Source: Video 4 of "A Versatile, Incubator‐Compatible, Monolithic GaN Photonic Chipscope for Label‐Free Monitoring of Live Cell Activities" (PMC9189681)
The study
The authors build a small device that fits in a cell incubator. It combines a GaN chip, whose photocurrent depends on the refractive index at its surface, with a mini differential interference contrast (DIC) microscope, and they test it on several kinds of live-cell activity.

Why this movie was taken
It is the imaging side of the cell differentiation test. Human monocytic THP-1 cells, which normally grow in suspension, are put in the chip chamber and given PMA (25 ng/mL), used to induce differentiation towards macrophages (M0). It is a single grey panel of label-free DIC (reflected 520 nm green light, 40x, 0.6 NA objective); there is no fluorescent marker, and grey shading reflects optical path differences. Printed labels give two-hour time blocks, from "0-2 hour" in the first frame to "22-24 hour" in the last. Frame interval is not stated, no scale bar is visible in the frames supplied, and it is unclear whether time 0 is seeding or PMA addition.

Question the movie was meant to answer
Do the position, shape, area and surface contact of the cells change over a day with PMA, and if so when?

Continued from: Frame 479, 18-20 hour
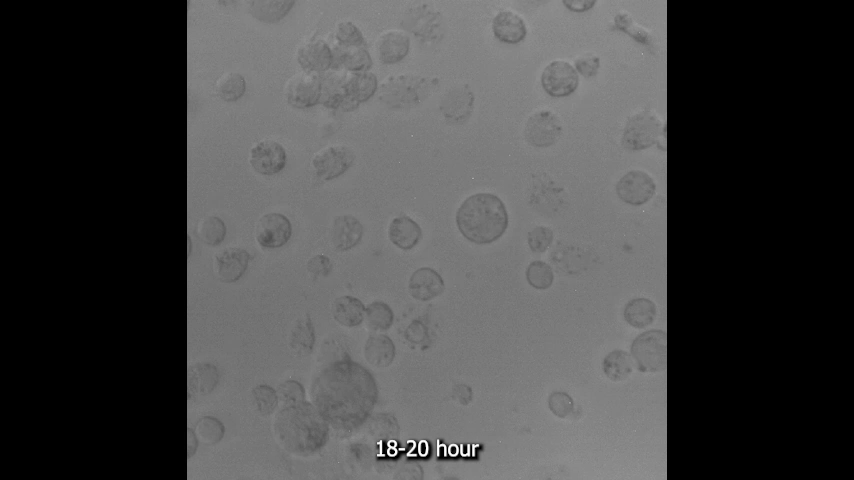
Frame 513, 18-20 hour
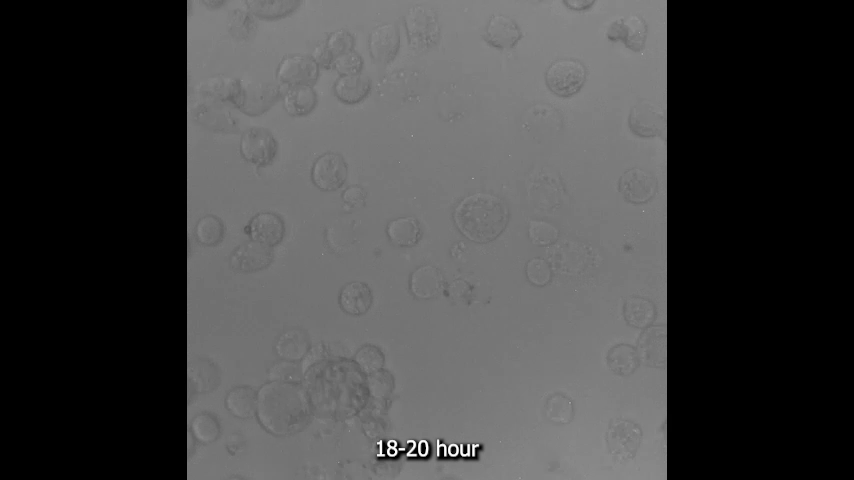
The THP-1 population splits further: some cells hold their ground as they thin, while others travel and trade contacts. The sheets beside the upper cluster, and an oval in the row, fade progressively without moving, until little but granules or a faint outline remains. Continued flattening on stable adhesion fits, although softer focus exaggerates it; the large round cell nearby still shows a rim.

The compact upper cluster loosens into separate, mostly round cells, some moving toward neighbours nearer the edge. Two small cells travel past stationary neighbours. One covers about five ordinary cell diameters while staying round, heading much the way the early stream ran, so being carried on a weak grip is as likely as crawling. The cell with the granular skirt also moves more than a diameter, its dark granules following, which weakens my dying-cell alternative without excluding drifting fragments.

Two rounded cells leave a third behind and dock on the larger giant, probably through sticky or integrin contacts. That giant becomes coarsely folded, perhaps ruffled or overlain by neighbours, while its partner regains a smooth disc, so fusion remains unsupported.

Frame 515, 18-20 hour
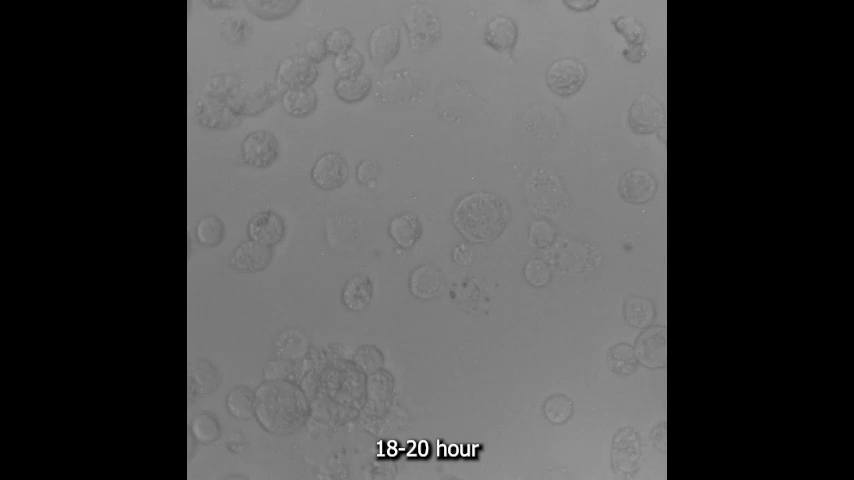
Most THP-1 cells keep their grip on the chip while individual cells remodel in place, so adhesion now outlasts any one cell shape. The thin sheets beside the upper cluster and the faint one in the row have not moved, and their outlines and granules are slightly easier to see, so part of the fading I described was focus. The cell with dark granules now looks broader and thinner, with the granules scattered over a wider area; spreading is likely, though shed fragments remain possible.

Elsewhere, a frayed oval cell rounds and trails a tail, another loses its tail, and a smooth crescent-shaped cell near the edge becomes narrow and ragged, consistent with local actin protrusion and retraction. The dark particle at one round cell's rim now overlies the cell body. It is probably stuck to the surface and carried by the cell's cortex or by rotation; a change of position alone gives no evidence of engulfment. The docked giants stay distinct.

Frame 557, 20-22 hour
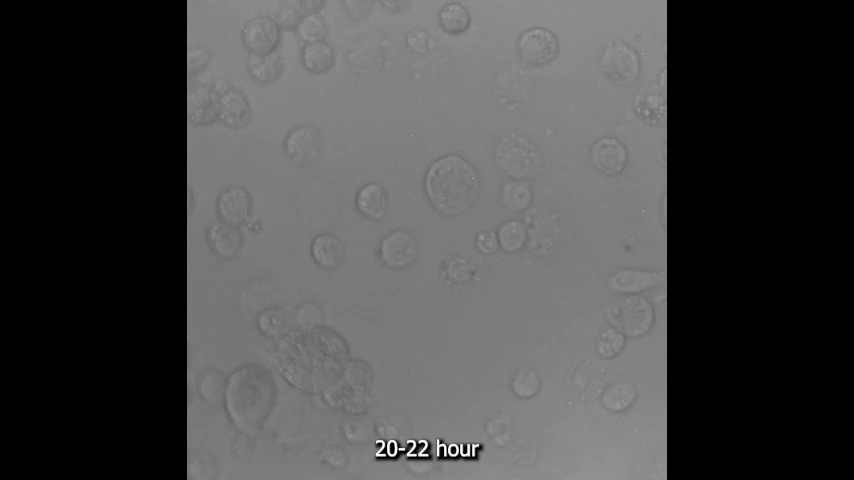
The two giant THP-1 cells separate after hours of contact, strengthening the view that they never fused. Once the common field displacement is removed, the smooth giant grows a tapered end facing away from its partner, partly retracts it, extends it again and shifts toward that side as a gap opens. Its partner lengthens into a folded oval, still carrying smaller cells. Actin protrusion and traction probably broke a weak contact, with the partner's movement contributing.

A round cell above the giants elongates, loses its rim and becomes a faint sheet almost in place, as expected for flattening after adhesion, although softer focus exaggerates it. The earlier sheets near the large round cell and in the row keep their places. The large round cell itself remains unspread.

The dark particle that overlay a round cell emerges at the opposite rim, slides down to the contact with the cell below, then lies just off the edge. The cell therefore carried it on its surface, probably by cortical movement or rotation, without engulfing it.

The dark-granule cell gathers into a compact body with fewer granules around it, so the spreading I proposed was at least partly reversible. A small granular cell crawls or drifts to a round neighbour and docks, while an edge cell stretches into a tapered spindle, probably polarizing.

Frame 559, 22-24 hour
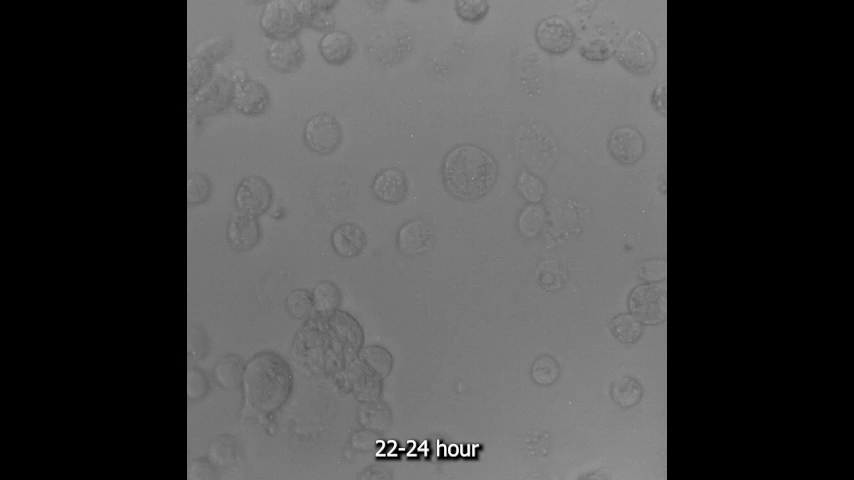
By 22–24 hours most THP-1 cells are anchored, but only a minority are spread, so PMA's clearest effect here is on surface contact and not yet on population-wide area. After a shared field displacement is removed, most larger cells keep their positions. The granule-dotted sheets near the large round cell and upper cluster also persist, supporting stable adhesion, while that large cell remains round.

Several small granular bodies, including the one recently docked on a round neighbour, are gone from their places. They probably crawled away or detached, so that contact was weak. The dark-granule cell has also left; a skirted cell about two diameters away may be it.

The smooth giant stays put but becomes a teardrop with a ragged tuft and faint apron at its narrow end, probably retraction fibres or a thin lamella. Its partner folds more coarsely, still carrying cells, and the two remain separate. Near the large cell, a formerly blunt neighbour points toward a sheet, probably polarizing. Macrophage identity remains untested.

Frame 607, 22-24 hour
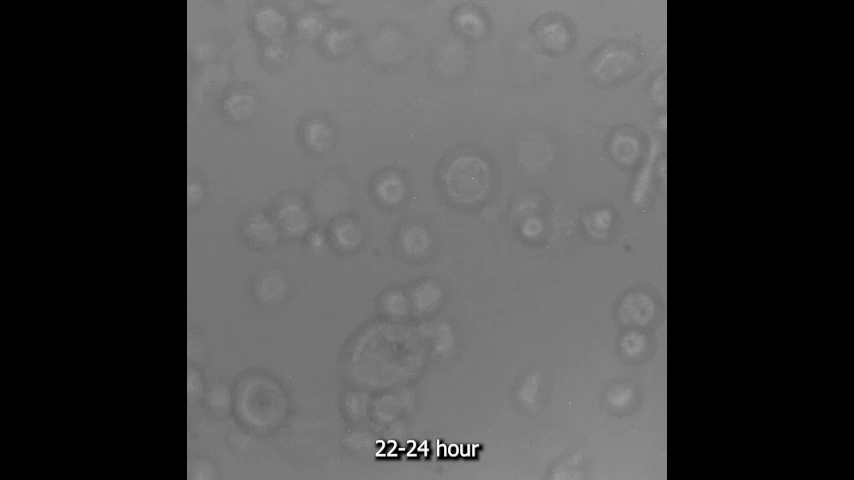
The two giants, already separate, end up further apart: the THP-1 cells still exchange contacts and shapes late in this last block, while the thinnest cells hold their ground. The smooth giant's teardrop end lengthens into a broad neck, then withdraws early and the cell stays a disc, so contraction won over that protrusion. Its partner gathers from a folded mass into a rounder body, then crawls on, ending about one diameter away. Two round cells on its upper side travel with it, suggesting their adhesion to it outlasts their grip on the chip, and I see no sign of the giants having fused.

A cell near the edge stretches, shortens and stretches again into a slender spindle as it passes a round neighbour, as expected for cycles of protrusion and rear release. The neighbour that pointed toward a sheet re-rounds, so that polarization was brief.

The sheets near the large round cell and upper cluster stay in place; lost granules, pale centres and halos reflect focus. The large cell remains round. Contact has therefore changed earlier and more widely than area, without proving M0 identity.

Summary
PMA mimics diacylglycerol and activates protein kinase C; in other THP-1 work this raises integrin expression and remodels actin, so suspended monocytes attach and spread. Here, at 0–2 hours, the cells are nearly all round. From then until late in the 4–6 hour block most are carried across the chip in a common stream toward one edge, while a few bodies hold and some cells stall for a time. The stream stops within minutes across the whole field, at about 5.5 hours if the block is evenly sampled, and cells then keep their places. By 6–8 hours most are stationary but still round, while a minority flatten or taper. From 6 to 16 hours, individual cells elongate, crawl, trade contacts and re-round, probably because actin protrusion and new adhesions compete with cortical tension. From 16 to 20 hours, more cells thin into low sheets; some re-round, but a few stay in place for hours. The giant cells dock at 14–16 hours, separate at 20–22 hours and show no sign of having fused. At 22–24 hours the population remains mixed: most cells hold their places and many are round.

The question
The movie answers this partly. Position changes first: loose cells are swept along until about 5.5 hours, then mostly hold their places, though some crawl or are carried throughout. The stop is too abrupt and shared to be read as adhesion alone, since the medium may have calmed; lasting attachment is better supported later, when loose bodies and cells travel past stationary neighbours. Shape changes in a minority just after the stop, late in 4–6 hours, and more widely by 12–14 hours. Contact area probably increases in some cells, best shown by the granule-dotted sheets at 18–20 hours, but often reversibly. DIC does not show contact directly, and at 22–24 hours soft focus prevents comparison of areas. A partial response by a day is not surprising: in one THP-1 clone, adherent cells first appeared around 8–10 hours of PMA and shape changed most at 48–96 hours (PMC7347797). Without an untreated control or a clear time zero, the changes cannot be assigned to PMA, nor can M0 identity be established.

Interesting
1. Anchoring and spreading separate. The large round cell stays put for hours without flattening, while nearby cells become sheets. Neighbours may differ in integrin activation, cortical tension or cell-cycle state. I am fairly confident of the difference, not its cause. Image integrins, actin and a cell-cycle reporter live, with a myosin inhibitor.

2. A giant cell about 1.4 times as wide as any in the first frame is swept in from outside the field at 4–6 hours, already large. It therefore did not form in view, and could be polyploid or the product of an earlier fusion. It later slides around a neighbour, crawls and docks without fusing. Track nuclei and DNA content, and mix two differently labelled populations to detect fusion.

3. From 18 to 22 hours, a dark particle moves from one rim of a round cell, over its body, to the opposite rim and then off its edge. The cell handled it at the surface and did not engulf it, perhaps by cortical flow or rotation. I am confident of the path, not the cause. Phagocytic function therefore remains untested; add pH-sensitive beads, membrane and actin labels and an untreated control.

